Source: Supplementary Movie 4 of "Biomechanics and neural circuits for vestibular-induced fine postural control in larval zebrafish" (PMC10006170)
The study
The authors roll-tilt zebrafish larvae in the dark, film their behaviour, and study the mechanics and neural circuits of postural control.

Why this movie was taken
To watch one larva (6 days post fertilization) during roll tilts when its head is held and it cannot change its own head roll. The head is embedded in 2% agarose; agarose caudal to the swim bladder was removed, leaving the caudal body free. The view is from the dorsal side, head at the top, in transmitted infrared light; there is no fluorescent marker. The camera tilts together with the chamber, so the tilt itself is not seen as image rotation. The graph below shows chamber tilt in degrees against time (0 to 35 s): a left-down tilt to 20°, return to level, then a right-down tilt to 20° and return (15°/s). A darker line marks progress along the trace. Playback is 2× speed. No scale bar is shown.

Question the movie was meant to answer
What, if anything, does the free part of the body do during roll tilts, and does it depend on tilt direction?

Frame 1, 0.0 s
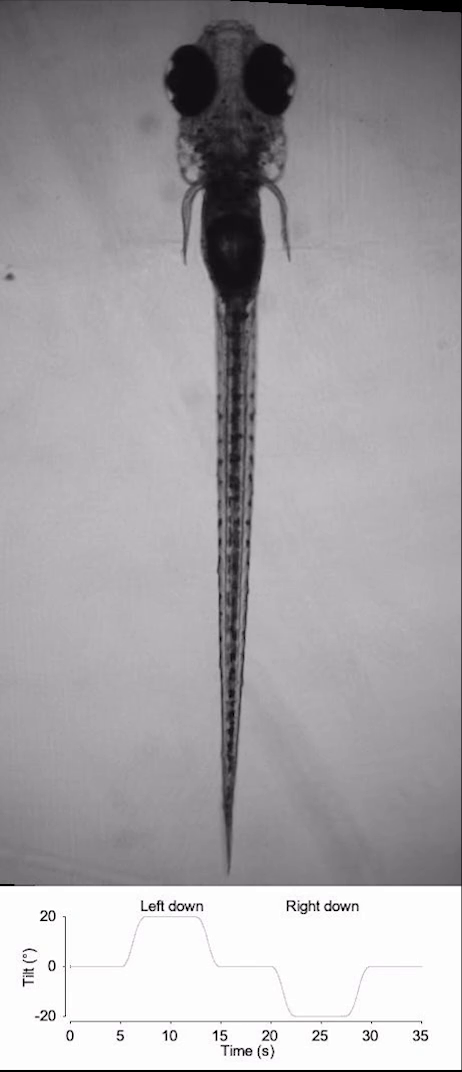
At rest and level, this 6-day-old larva is giving its vestibular system no roll to correct. The trunk and tail lie almost straight behind the head, with no sustained bend to either side. The pectoral fins are folded back, but their bases lie in front of the agarose edge, which crosses the body at the swim bladder, so their stillness says little about motor drive.

In larval zebrafish generally, hair cells beneath the utricular otoliths sense head tilt relative to gravity. Their signals pass through vestibular nuclei to eye motor neurons and, through descending brainstem pathways, to spinal motor neurons that drive the segmented muscles on each side of the trunk. Uneven left-right activation bends the body. Staying upright takes active control, because the dense tissues and the gas-filled swim bladder, the opaque swelling behind the fins, tend to make the fish unstable in roll.

Here agarose holds the head, so no movement can cancel the tilt that the otoliths report, and darkness removes visual cues. The free caudal body, its midline and flanks marked by pigment cells, can show any motor output. An active response should probably reverse with tilt direction, but passive sagging of the tail under gravity could reverse too, so timing and bend location will matter. This single frame sets the baseline and cannot exclude low-level muscle tone.

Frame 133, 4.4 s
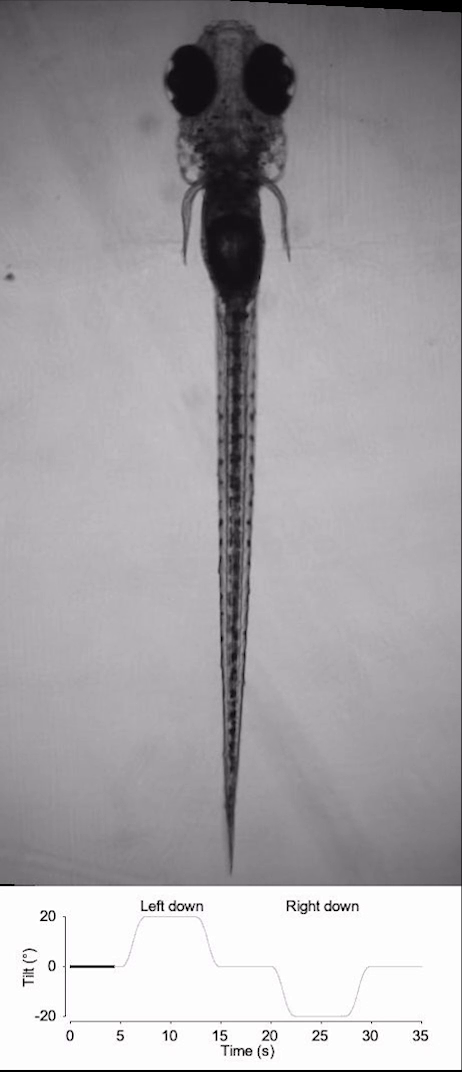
The larva stays quiet through the level period: with no roll to report, its balance system gives the trunk no visible left-right command. The free body remains almost straight from the swim bladder to the tail tip, with no swim bout. The tail tip creeps very slightly toward the fish's right, with no clear bend in the trunk. This is too small and slow for a swimming stroke, and could be a small drift in resting muscle tone or passive settling of the freed tail.

More than four seconds of stillness strengthens the baseline. A sustained bend that begins with the coming left-down tilt would be hard to put down to spontaneous movement. Quiet does not mean silent throughout the pathway, however. Utricular afferents in vertebrates generally fire at rest, whereas vestibulospinal neurons recorded in larval zebrafish fire little or not at all at rest (PMC10241381). The level fish may therefore have active sensory input but weak descending drive, which this movie cannot show.

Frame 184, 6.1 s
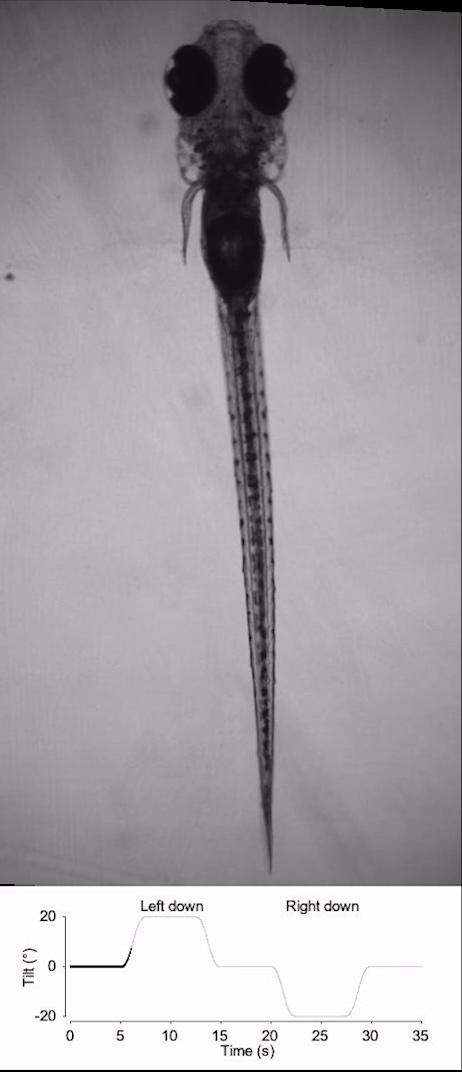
The larva now responds to the left-down tilt by bending its free body to the right, the side that is going up. As the tilt began the tail first shifted about 0.2° the other way, toward the lowered side, as slight sag or lag would do. It had barely moved right at about 3°, then bent clearly by about 7°, while the tilt was still increasing. The trunk flexes mainly just behind the swim bladder, and the rest of the body swings over nearly straight, its tip trailing slightly, probably from water drag.

Passive sagging would carry the tail toward the lowered left side, so the direction argues for right-side muscle contraction, probably driven by otolith signals through descending brainstem pathways. Inertial or fluid lag is not excluded, but the tiny opposite shift at onset suggests it is weak; a bend that outlasts the rotation would weaken it further. No alternating strokes appear, so this does not look like a swim bout.

Both eyes also made one quick turn of about 1° to the right at about 5.1–5.2 s, near the start of the tilt. That could be part of the vestibular response or a spontaneous gaze shift, so a spontaneous bend remains possible until it repeats.

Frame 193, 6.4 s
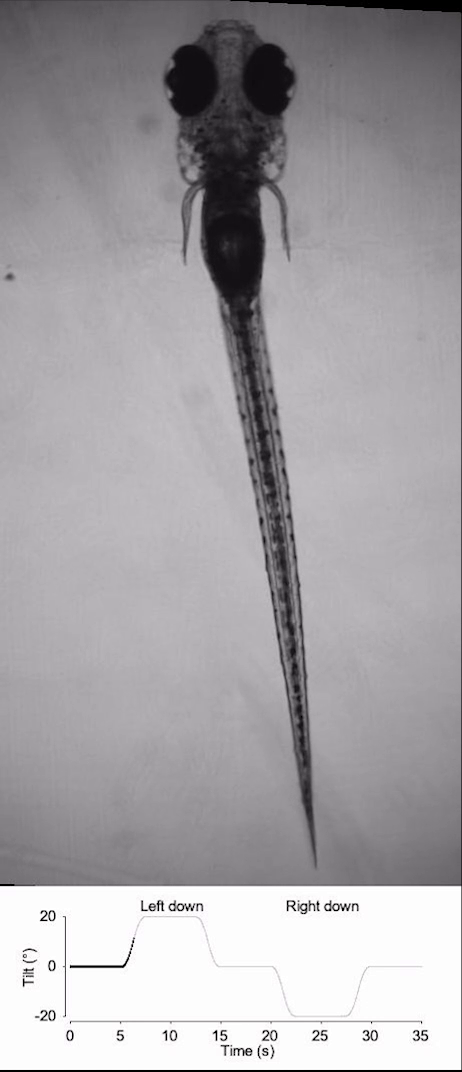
The larva deepens its rightward bend as the left-down tilt grows from about 7° to 11–12°. The free body swings on in one smooth sweep at a nearly constant rate, with no reversal, so a swim bout or an escape turn, which takes only milliseconds, now looks less likely. The steady build-up suggests graded, one-sided recruitment of right trunk muscle, probably slow fibres, which suit weak, prolonged contraction.

The flexion stays concentrated just behind the swim bladder, while the far tail curves back slightly, as expected if it is towed through water by muscle acting near its base. Bending there could shift body mass relative to the buoyant swim bladder and so create a righting torque, but that is a guess. With the head held, the bend cannot reduce the tilt sensed by the otoliths, so the drive goes uncorrected. Because the chamber is still rotating, the frames cannot yet separate a response to tilt angle from one to rotation speed.

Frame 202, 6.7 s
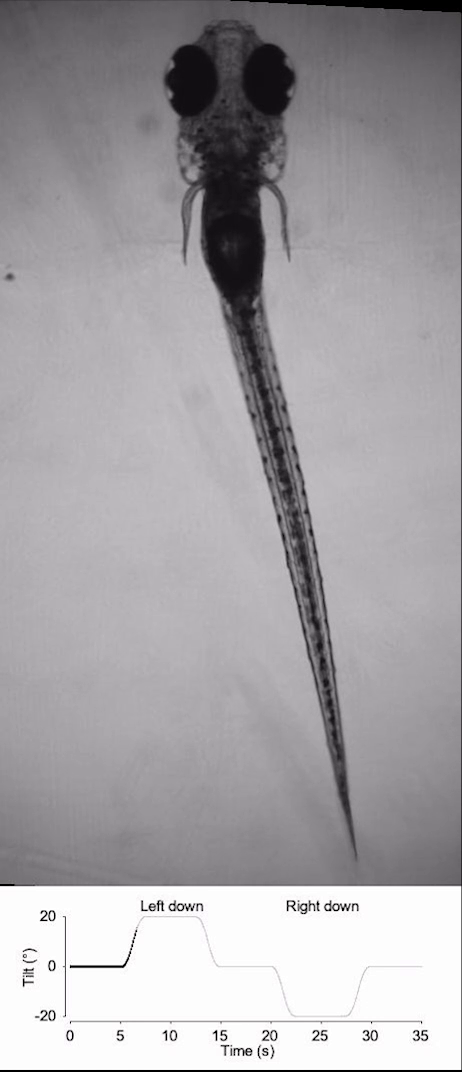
The larva keeps strengthening its rightward bend as the left-down tilt climbs from about 11° to roughly 15–16°. The body behind the swim bladder swings a further 4° or so toward the raised side at an almost even pace, without pausing or reversing. That even pace fits motor output that builds with head tilt, probably as utricular afferents report a growing tilt and descending pathways recruit more right-side slow muscle.

The chamber is turning at a nearly constant speed here, so a bend set only by rotation speed should be levelling off. Its continued growth leans toward tilt angle as the main drive, though a sluggish, speed-driven muscle response could look the same until rotation stops. Steady drag or inertia also explains the growth less well.

The flexion remains concentrated just behind the swim bladder, with the far tail trailing slightly. The free body makes one sweep with no alternating strokes, so this still looks like postural bending rather than swimming.

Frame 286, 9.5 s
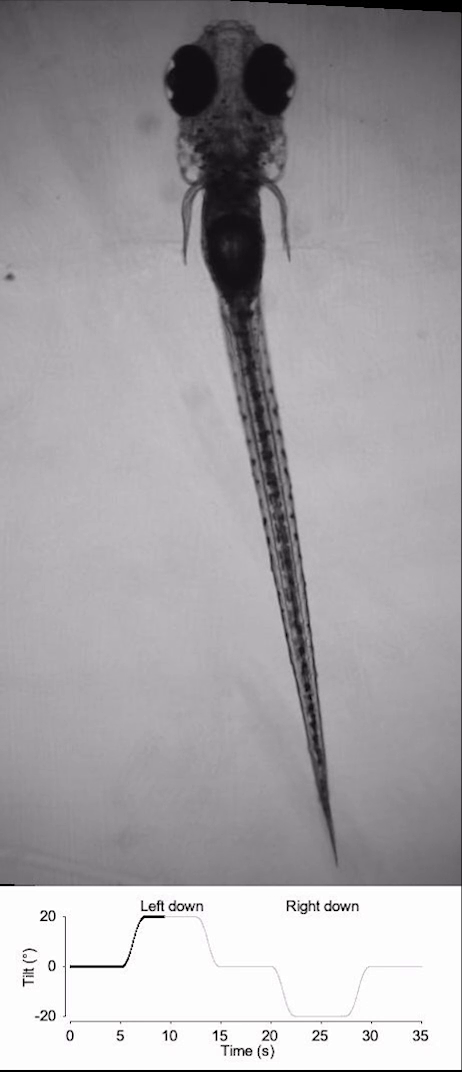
The larva carries its rightward bend to a peak as the left-down tilt reaches 20°, then partly relaxes while the tilt is held. The free body reaches about 16–17° to the right at 7.2–7.7 s, falls back quickly until about 8.6 s and then slowly, leaving about 9.5° at 9.5 s. It does not return to straight or cross to the left. The far tail goes out of focus around the peak, when it is hardly moving sideways, and sharpens as the bend relaxes. The strongest bend therefore probably includes some vertical tipping or twist, as uneven dorsal and ventral muscle activity could produce.

A bend lasting about two seconds after rotation stops argues strongly against inertia or fluid lag. It still points toward the raised side, against gravity, so right-side muscle is probably still contracting.

My earlier lean toward tilt angle as the main drive now needs qualifying, because the bend shrinks while the angle stays constant. A strong dynamic response plus a weaker sustained one fits better. Utricular afferents in vertebrates generally include adapting and sustained types, and zebrafish imaging also points to separate dynamic and static channels (PMC10151581). Decline may begin there, though central adaptation or muscle fatigue could contribute. With the head still tilted, the decline is not due to successful righting.

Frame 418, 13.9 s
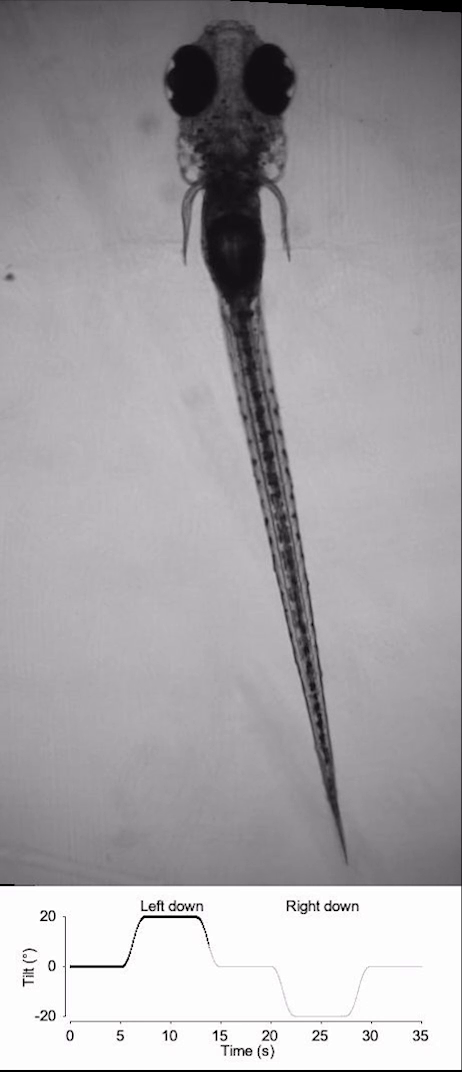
The larva holds a steady rightward bend for as long as the left-down tilt lasts. From 10.3 to 12.5 s the free body stays about 9° toward the raised side, wavering by less than a degree. So the relaxation after the peak has levelled off above zero, as expected if sustained otolith signals keep right-side slow muscle tonically active. Progressive fatigue now looks less likely.

When the chamber starts back toward level, the bend does not simply unwind. It deepens by nearly 3°, to about 12° at 13.4 s with tilt near 16°, then eases to about 10.5° by 13.9 s, when tilt is only about 9°. It is now larger than at the same tilt on the way out, so bend does not track angle alone. A simple rotation-speed drive should have pushed the body left. Passive inertia or fluid lag at rotation onset is probably too weak, because the start of the tilt moved the tail by only about 0.2°. A brief change in motor drive is therefore the more likely cause, though the movie cannot show muscle activity. No swimming strokes are visible.

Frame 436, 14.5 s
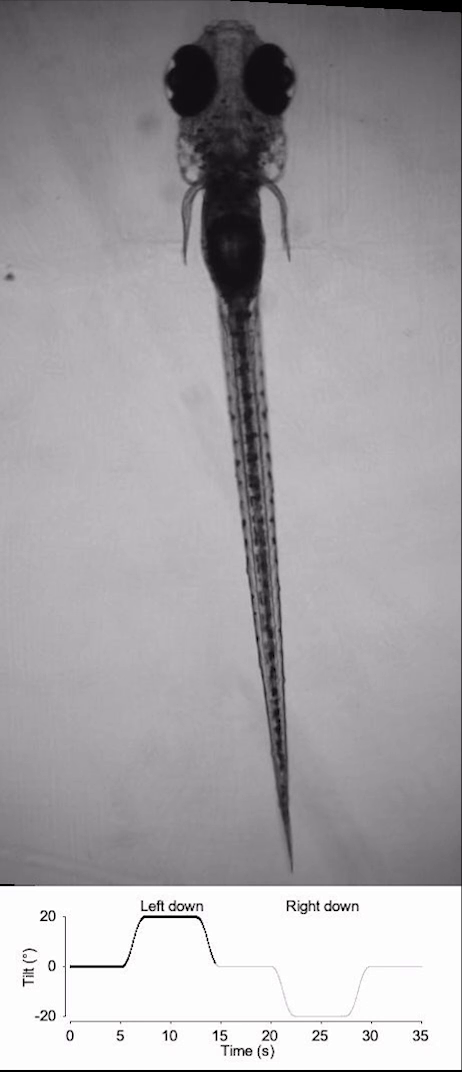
The larva now releases its rightward bend as the chamber nears level, consistent with the otolith-driven command to right trunk muscle fading. The free body falls from about 10.5° to 6° while tilt drops from roughly 9° to about 2°. It swings back mainly about the flexion site just behind the swim bladder, without crossing to the left or making alternating strokes, so this is not a swim bout.

The return speeds up through the interval and is quickest in the last 0.2 s, when the chamber is already slowing. The bend therefore lags the tilt: about 6° remains near level, whereas the body had barely moved at 3° on the way out. Slow decay of descending drive, slow-muscle relaxation and water drag could all contribute. Elastic recoil of the trunk probably does some of the straightening; whether left-side muscle helps cannot be seen. The level hold will show whether the remaining bend disappears.

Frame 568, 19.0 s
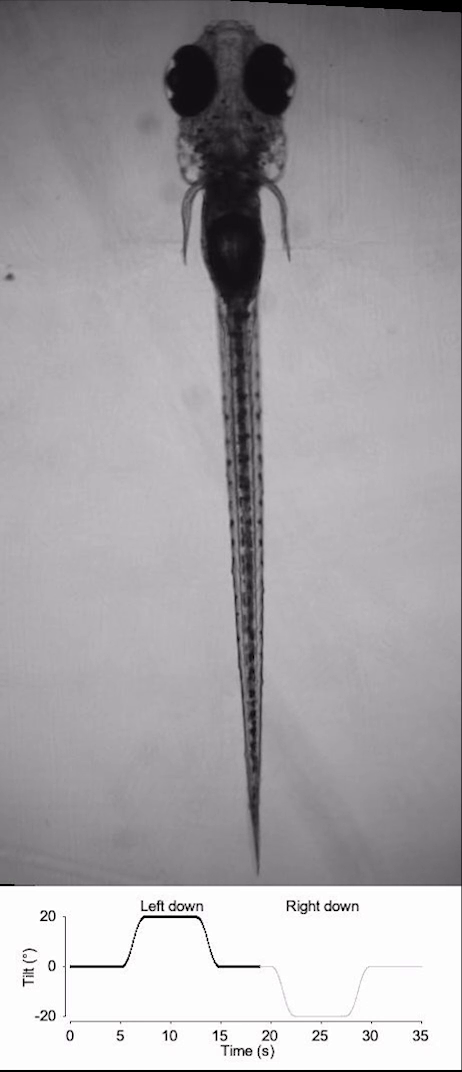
With the head level again, the larva loses most of its rightward bend, so the strong bend needs a tilted head to maintain it. The free body falls from about 6° to just under 3° by 15.3 s, then creeps to about 2° by 19.0 s without crossing to the left. It shows no swimming strokes.

The early, fast phase probably reflects fading otolith drive, muscle relaxation and elastic recoil of the trunk against water. The slow creep over several seconds fits decaying residual muscle tone or viscoelastic settling of the tissue. The last 2° is an after-effect rather than this fish's original resting posture: before the tilt its free body lay about 1° to the left by the same measure, so it is still nearly 3° to the right of where it began.

The lack of a leftward rebound gives no sign that left-side muscle actively straightened the body, though weak activity there would not be visible. The near-straight posture is a good starting point for the right-down tilt: a tilt-dependent reflex should now bend the body left.

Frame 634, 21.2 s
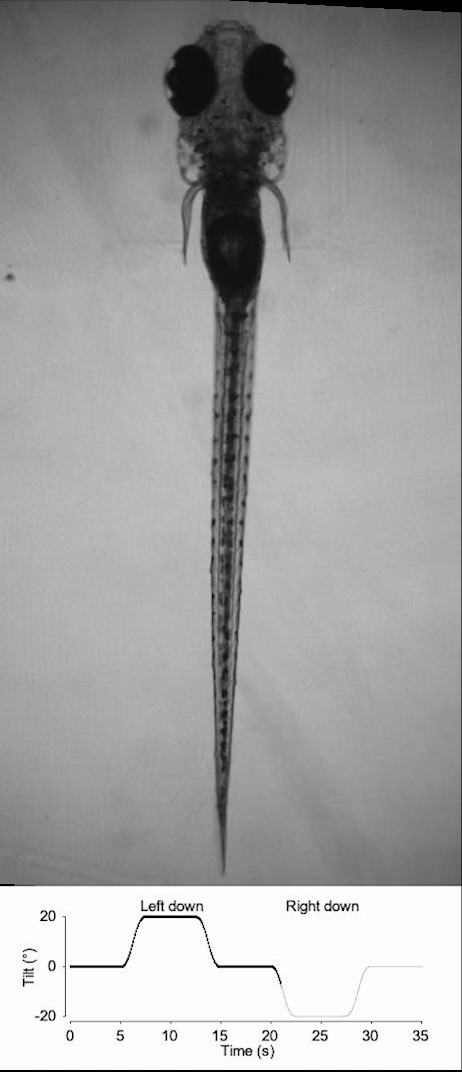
The larva now reverses its response: as the right-down tilt builds, its free body swings left, again toward the side that is going up. The leftover rightward bend had eased only slightly further, to about 1.8° at 20.4 s, so it was still an after-effect of the first bend when this tilt began. As the tilt started the tail first shifted by little more than a tenth of a degree to the right, the lowered side, mirroring the tiny onset shift of the first tilt. It had moved only about half a degree left by 20.8 s, at roughly 3° of tilt, then swept through straight to 1–2° left by 21.2 s, at about 7°.

Repetition with the opposite sign, at a similar point in the tilt, makes a spontaneous bend unlikely. No quick eye turn marks the start of this tilt, so the bend does not need one. Gravity would pull the tail right, so left trunk muscle is probably contracting; loss of right-side tone alone would not readily carry the body past straight and uphill. Otolith signals presumably now favour the descending drive to the left side.

The swing again pivots mainly just behind the swim bladder, without swimming strokes. Whether it grows and outlasts rotation, as on the other side, remains to be seen.

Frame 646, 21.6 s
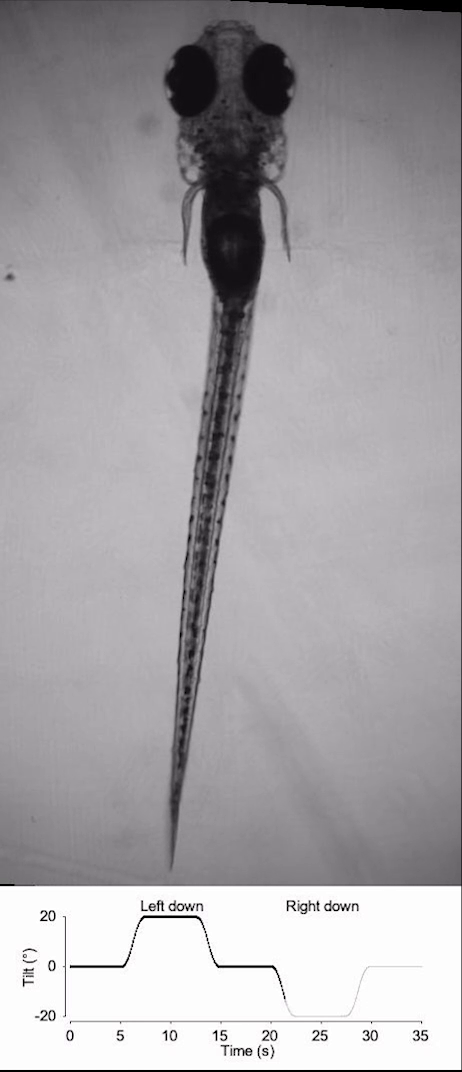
The larva strengthens its leftward bend as the right-down tilt grows from about 7° to roughly 13–14°, so the opposite side of its trunk now shows the same graded build-up. The free body swings from 1–2° to about 6° left, toward the raised side, in one continuous sweep without alternating strokes. Because it set out from about 2° right, the total change is about 8°, well beyond simple loss of right-side tone.

The likely cause is growing otolith drive recruiting left slow muscle. The trunk again flexes mainly just behind the swim bladder, and the far tail slopes slightly less, as if towed through water. The shared bend site suggests that both sides use mirror-image circuits acting on the same body region, though this movie cannot show which motor neurons fire.

Rotation is still under way, so lag or inertia is not excluded for this direction until the hold.

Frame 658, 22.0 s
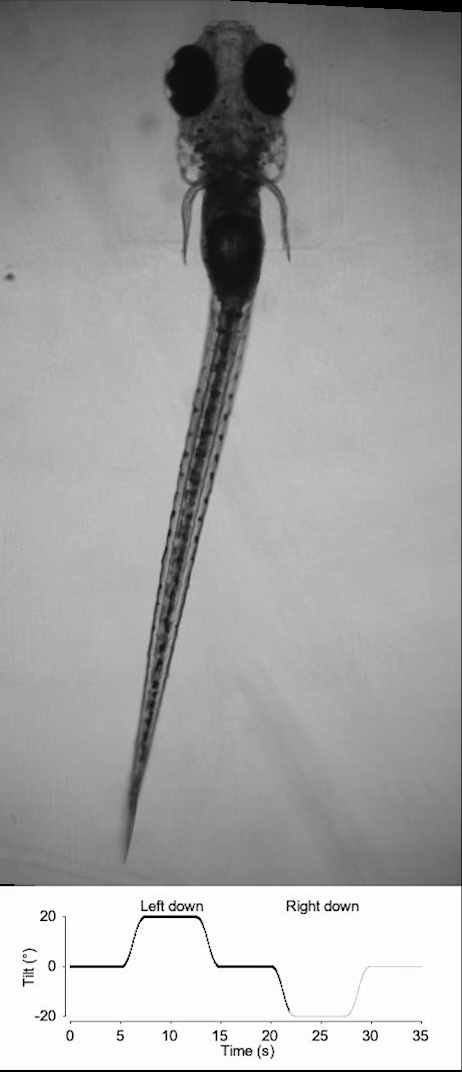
The larva carries its leftward bend further as right-down tilt rises from about 13–14° to roughly 18°, so left trunk muscle is probably still being recruited. The free body moves from about 6–7° to 11° left, toward the raised side, in one sweep without reversal or alternating strokes. From where it stood just before this tilt it has now swung about 13°, but from the posture it held before any tilt only about 10°. At a similar stage of the left-down tilt the body had moved about 15° right, so the left bend is somewhat smaller.

The sweep slows through the interval as the chamber itself decelerates. Continued growth while rotation slows argues against a bend set by instantaneous speed alone, although a lagging, speed-sensitive muscle response could still look like this.

The flexion remains just behind the swim bladder. The near part of the free body now slopes more steeply than the far tail, fitting muscle force applied near the base while water resists the thin tail. The hold will test whether this side also peaks and then partly relaxes.

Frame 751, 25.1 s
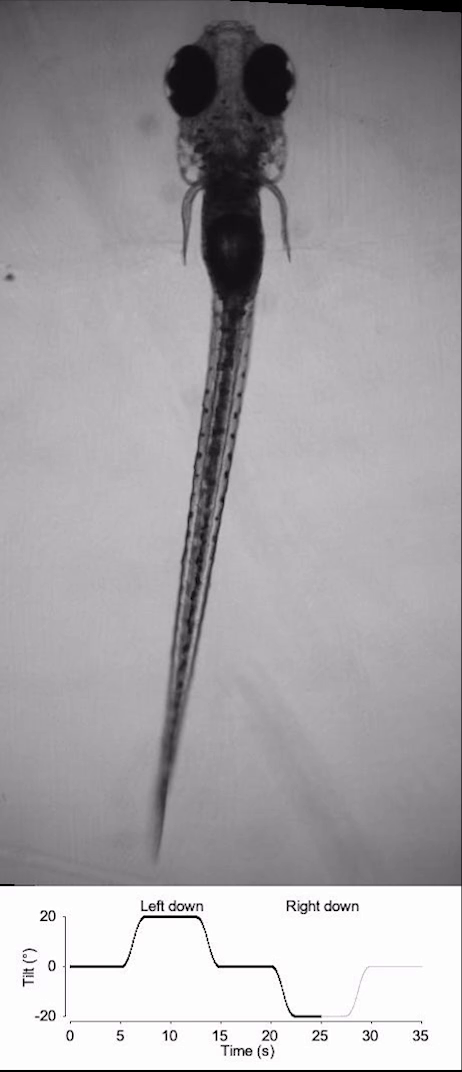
The larva repeats the peak-then-hold pattern on its left side, so both sides appear to have a strong dynamic response and a weaker sustained one. Its free body reaches about 14–15° toward the raised side near 22.5 s, as tilt reaches 20°, falls quickly to about 10.5° by 23.6 s, then holds at 10° until 24.8 s. From its posture just before this tilt the peak excursion is about 16°, but from the posture before any tilt it is about 14°, less than the 18° reached to the right. The far tail again softens at the peak and partly sharpens, so this bend too probably has a vertical or twisting part.

A bend lasting more than two seconds after rotation stops, still directed uphill, argues against inertia or sagging here too. Left slow muscle is probably held active by sustained otolith drive, with adaptation in afferents or central circuits trimming the early peak.

By 25.1 s, the body has dropped to about 8.5° left without any change in tilt, and the far tail is strongly defocused. Both eyes turned quickly by about 1° to the right at 24.7–24.8 s, just before the body began to ease rightward. The larva probably made a brief spontaneous gaze and posture adjustment, with the tail tipping or twisting, rather than a swim bout.

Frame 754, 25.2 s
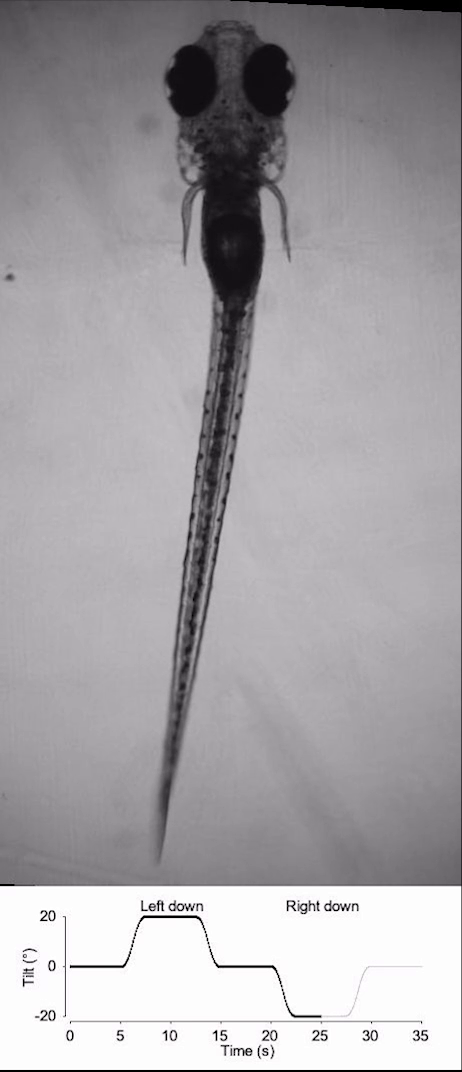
The larva is still easing out of its leftward bend and does not start a swim bout. Over this tenth of a second the free body moves about another third of a degree toward straight, from roughly 8.5° to 8° left, and the tail makes no opposing stroke. The change is small but well above the wavering seen while the bend was held, so left slow muscle is probably losing force step by step, or right muscle is briefly pulling against it. Tilt remains 20° right-down and the body still leans toward the raised side, so the postural drive has been reduced rather than switched off.

The far tail is still soft but is beginning to sharpen, although it goes on moving sideways at much the same slow rate. This makes motion blur from a fast beat unlikely. The tail probably tipped or twisted out of the focal plane and is now coming back, as uneven dorsal and ventral muscle activity could do. The event therefore looks like a small twitch laid over the hold; whether the bend recovers to 10° should help distinguish a brief dip from a lasting loss of tone.

